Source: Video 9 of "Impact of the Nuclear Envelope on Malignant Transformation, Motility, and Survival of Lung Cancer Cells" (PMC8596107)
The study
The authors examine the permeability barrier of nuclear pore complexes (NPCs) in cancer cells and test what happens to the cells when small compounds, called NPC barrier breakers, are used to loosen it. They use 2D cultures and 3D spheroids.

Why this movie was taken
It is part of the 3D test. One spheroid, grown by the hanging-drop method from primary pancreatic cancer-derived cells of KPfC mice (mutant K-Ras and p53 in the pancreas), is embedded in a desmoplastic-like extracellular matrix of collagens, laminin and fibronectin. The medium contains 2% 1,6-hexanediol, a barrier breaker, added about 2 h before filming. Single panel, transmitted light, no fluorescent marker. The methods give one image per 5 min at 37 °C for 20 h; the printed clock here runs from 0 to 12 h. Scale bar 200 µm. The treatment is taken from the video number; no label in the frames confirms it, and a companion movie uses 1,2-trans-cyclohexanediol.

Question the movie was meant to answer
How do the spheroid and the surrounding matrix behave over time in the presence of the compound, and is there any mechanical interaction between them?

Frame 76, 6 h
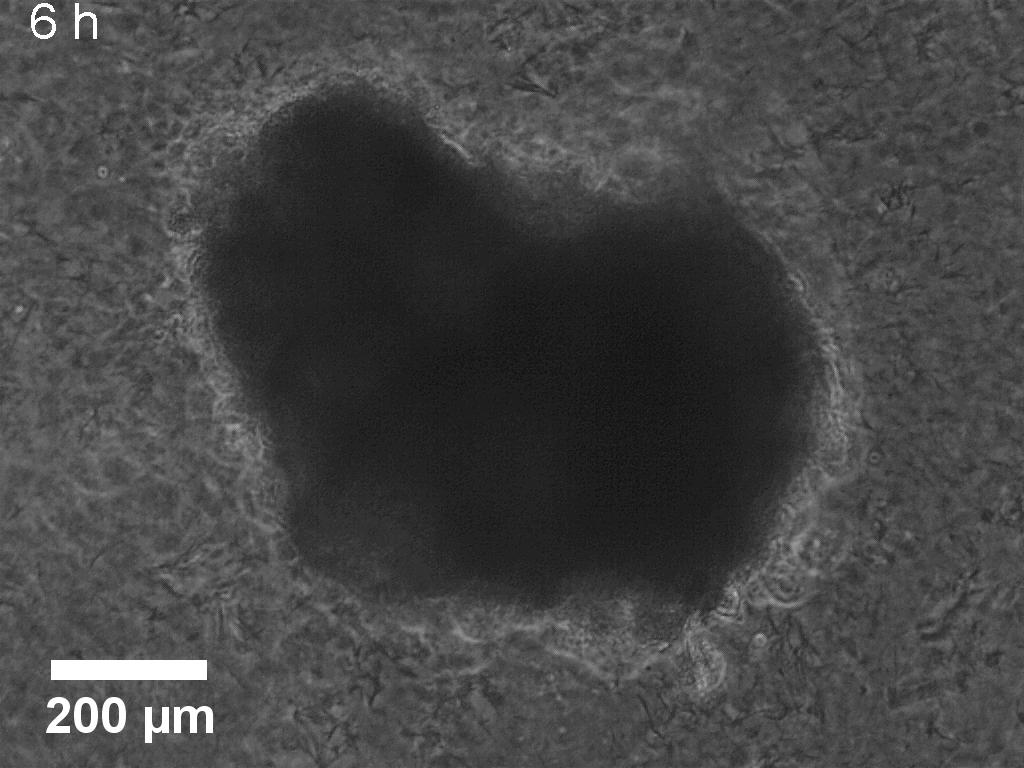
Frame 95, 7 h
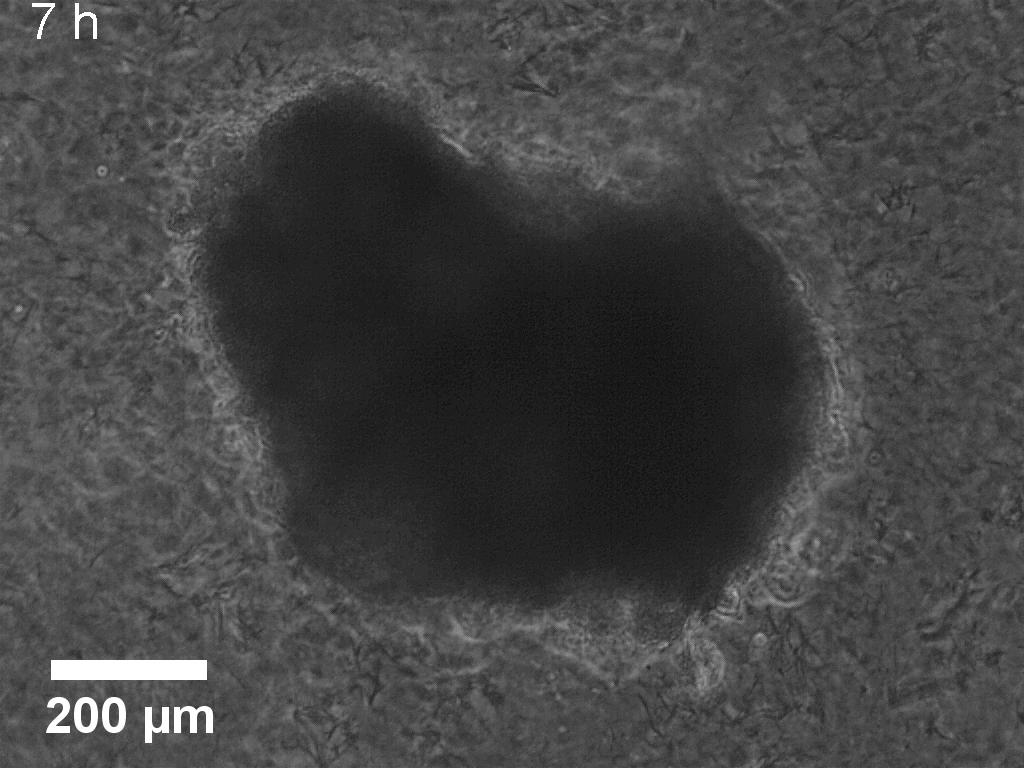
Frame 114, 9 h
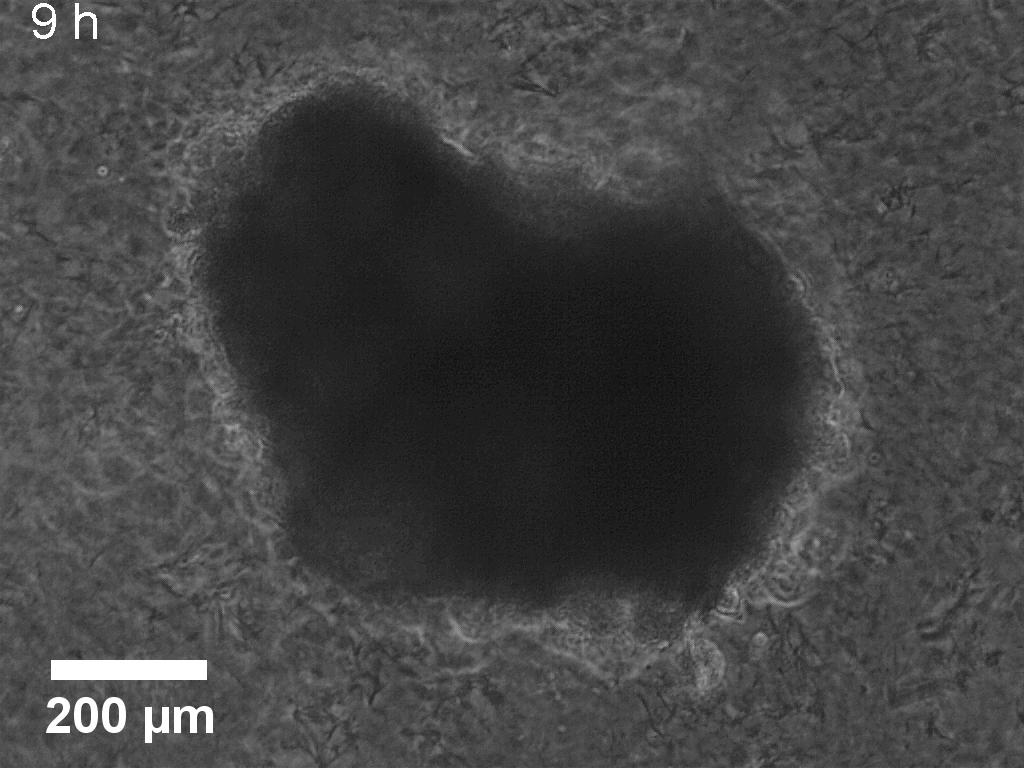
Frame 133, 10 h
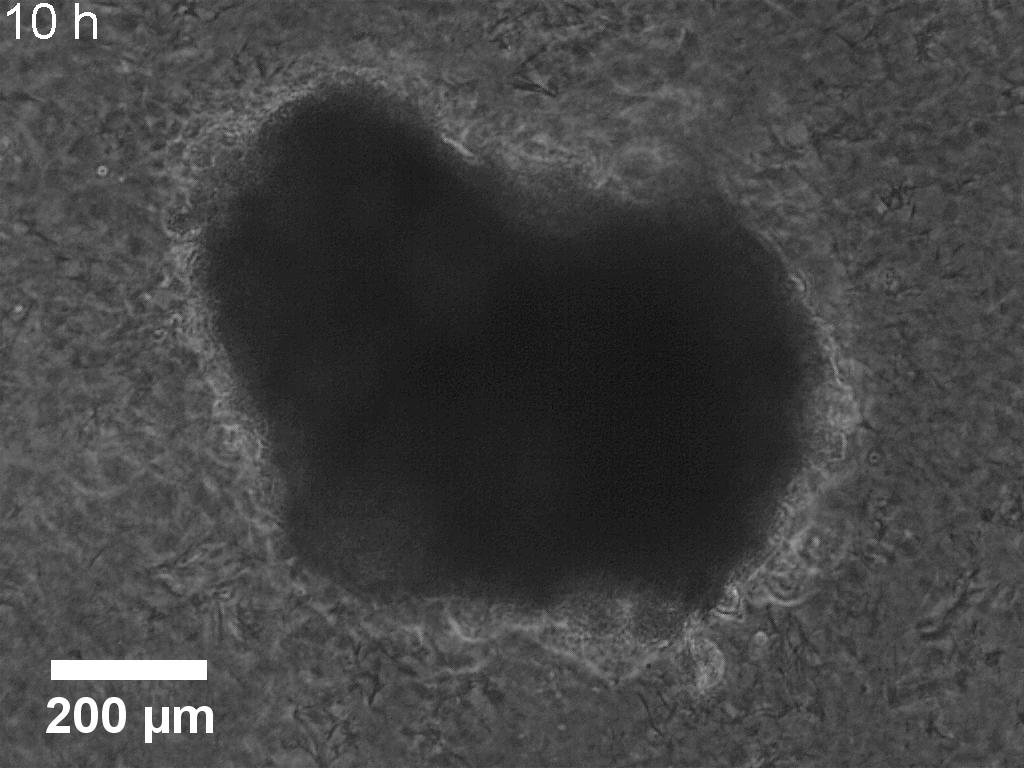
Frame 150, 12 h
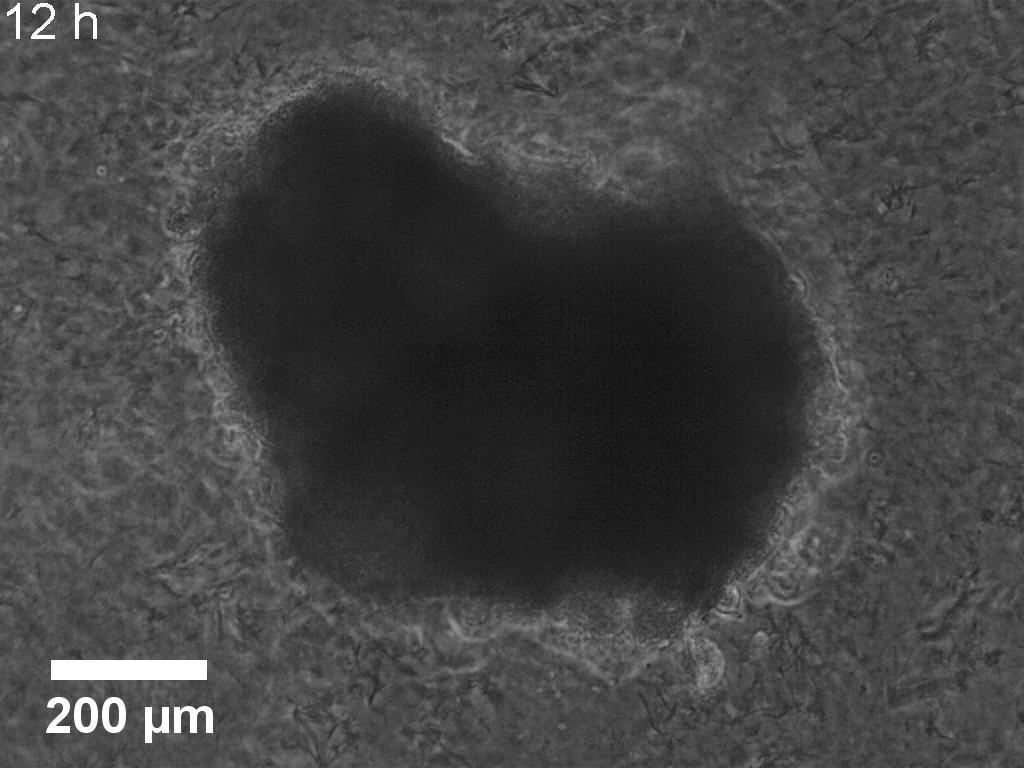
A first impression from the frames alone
Late second bulge swells in minutes, holds for more than an hour, then fades gradually without a burst. The frames show dense rounded material forming soon after 9 h, reaching about 60 µm along the rim, persisting past 10 h and becoming ragged after 11 h. Its time course is the reverse of the first lobe's: fast growth and slow loss rather than slow rounding and fast loss. The two may therefore be different processes, such as cortex detachment with slow leak or retraction here and osmotic swelling with rupture there. Such a late event, about 11 to 14 h into presumed 2% hexanediol, means that some surface compartments could still hold pressure, so the rim was not uniformly lysed from the start. This does not prove that the cells were alive.

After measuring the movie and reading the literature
One patch of tumour-ball edge remodels late
About nine hours into filming, one patch roughly 60 µm long at the edge of a drug-treated tumour-cell ball became rounded and bright over half an hour to an hour, but it did not measurably push the gel and was one of 19 such edge changes in the movie, so it does not reveal a separate process or living, pressurised cells.

Three limits come first. Nothing in this movie labels membrane, actin or viability; the untreated spheroid cannot serve as a control, because it moves and blurs so much that even its far matrix exceeds most rim changes; and the test for outward push came out negative.

The movie shows a tumour-cell ball presumed to be in 2% 1,6-hexanediol. The first reader saw a late bulge swell in minutes, last more than an hour and fade gently, the reverse of an earlier lobe that burst. I find a real event, in one patch of one spheroid, but not that contrast.

Between frames 110 and 120 a line-like stretch of the right rim becomes a rounded, textured patch about 60 µm long. Neighbouring features stay sharp and registered, so a global focus or drift artefact is unlikely; a local height change is possible. The pattern takes about 45-60 min to form, with a faint outer band in about 20 min. Firm edge contours shift by only 1-2 pixels, whereas the lobe's edge moved about 8 pixels before it ruptured, and a speck beside the patch is not displaced.

Whether it fades slowly is undecided. The whole pattern keeps two thirds at the end; the bright crescent falls late and quickly in some regions; in seven test regions the remaining rise ranges from 49% to below baseline, and only two of seven reach 80% loss before the film ends. It does not collapse in one frame in six of seven regions; one region has a drop near the lobe's.

It is also not special: 19 rim changes pass the same threshold, 11 on this flank, and this ranks fifth. They are spread 8, 7 and 4 over the film's thirds. The companion spheroid, in another barrier breaker, also has rounded rim bodies that come, persist and go.

The best account, at about even odds, is ordinary injury blebbing or swelling. ATP in such spheroids was one fifth of control at 20 h, and severe ATP loss is known to cause blebbing and later rupture. Shifting debris or loose cells is nearly as likely, given the missing push. The two-process reading and retained pressure are not supported. The source paper describes traction and ATP, not rim events, in the passages, figures and supplement I read. What remains is modest: in this spheroid the rim did not all change at once.

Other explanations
(a) Loose cells or debris rolling, slipping or changing height along the rim, without swelling: about 40%. For: no matrix push, repeated abrupt steps on this flank (11 of 19 events), displaced inner bright line. Against: rounded outline and new outer band. (b) First reader's two processes, cortex detachment with slow leak or retraction here versus osmotic rupture at the lobe: about 7%. For: no collapse like the lobe in 6 of 7 regions. Against: growth of 45-60 min by the whole pattern, loss not reliably slower than growth, outer band not retracting, n = 1 event each. Classical blebs expand in 10-30 s and retract in 1-2 min, unresolved at 5 min. (c) Global focus, drift or lighting: about 3%; against: steady neighbours.

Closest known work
Nearest opened: PMC3513597 (review): ATP depletion weakens cytoskeleton-membrane links, oncotic blebs form, later rupture. Same kind of injury; differs in cells and trigger, no spheroid, no hexanediol. PMC4395349 (opened): DMSO or glycerol blebs in HeLa inflating in about 1 or 10 min; mentions large stationary blebs in apoptosis/necrosis and apoptotic blebs leaving irregular remnants; single cells, far higher solute. PMC10329692 (opened): 5% ethanol blebbing reversible on washout, so blebbing does not decide live or dead. PMC4632591 (opened): bleb model, seconds to minutes. PMC7898662 (opened): 1,6-HD at 2.5% for 30 min, HeLa viability 97%; no 12 h or spheroid rim. PMC8596107 (opened): same movie, rim not described. PMC10376917: abstract only. Left as new: only the local, late timing of rim change in this hexanediol-treated spheroid.

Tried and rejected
Mean brightness of the whole patch: insensitive. Matrix push: absent, with a tracker that detects another shift. Robust growth/decay asymmetry: region dependent, and my first claim that the bright crescent returned to baseline holds only in some regions. S8 events at frames 133-138 near x 340 are or include a ring drifting in the matrix, not a rim bulge. S7 rerun with body registration: still unusable. Uniqueness of frame 115: rejected.

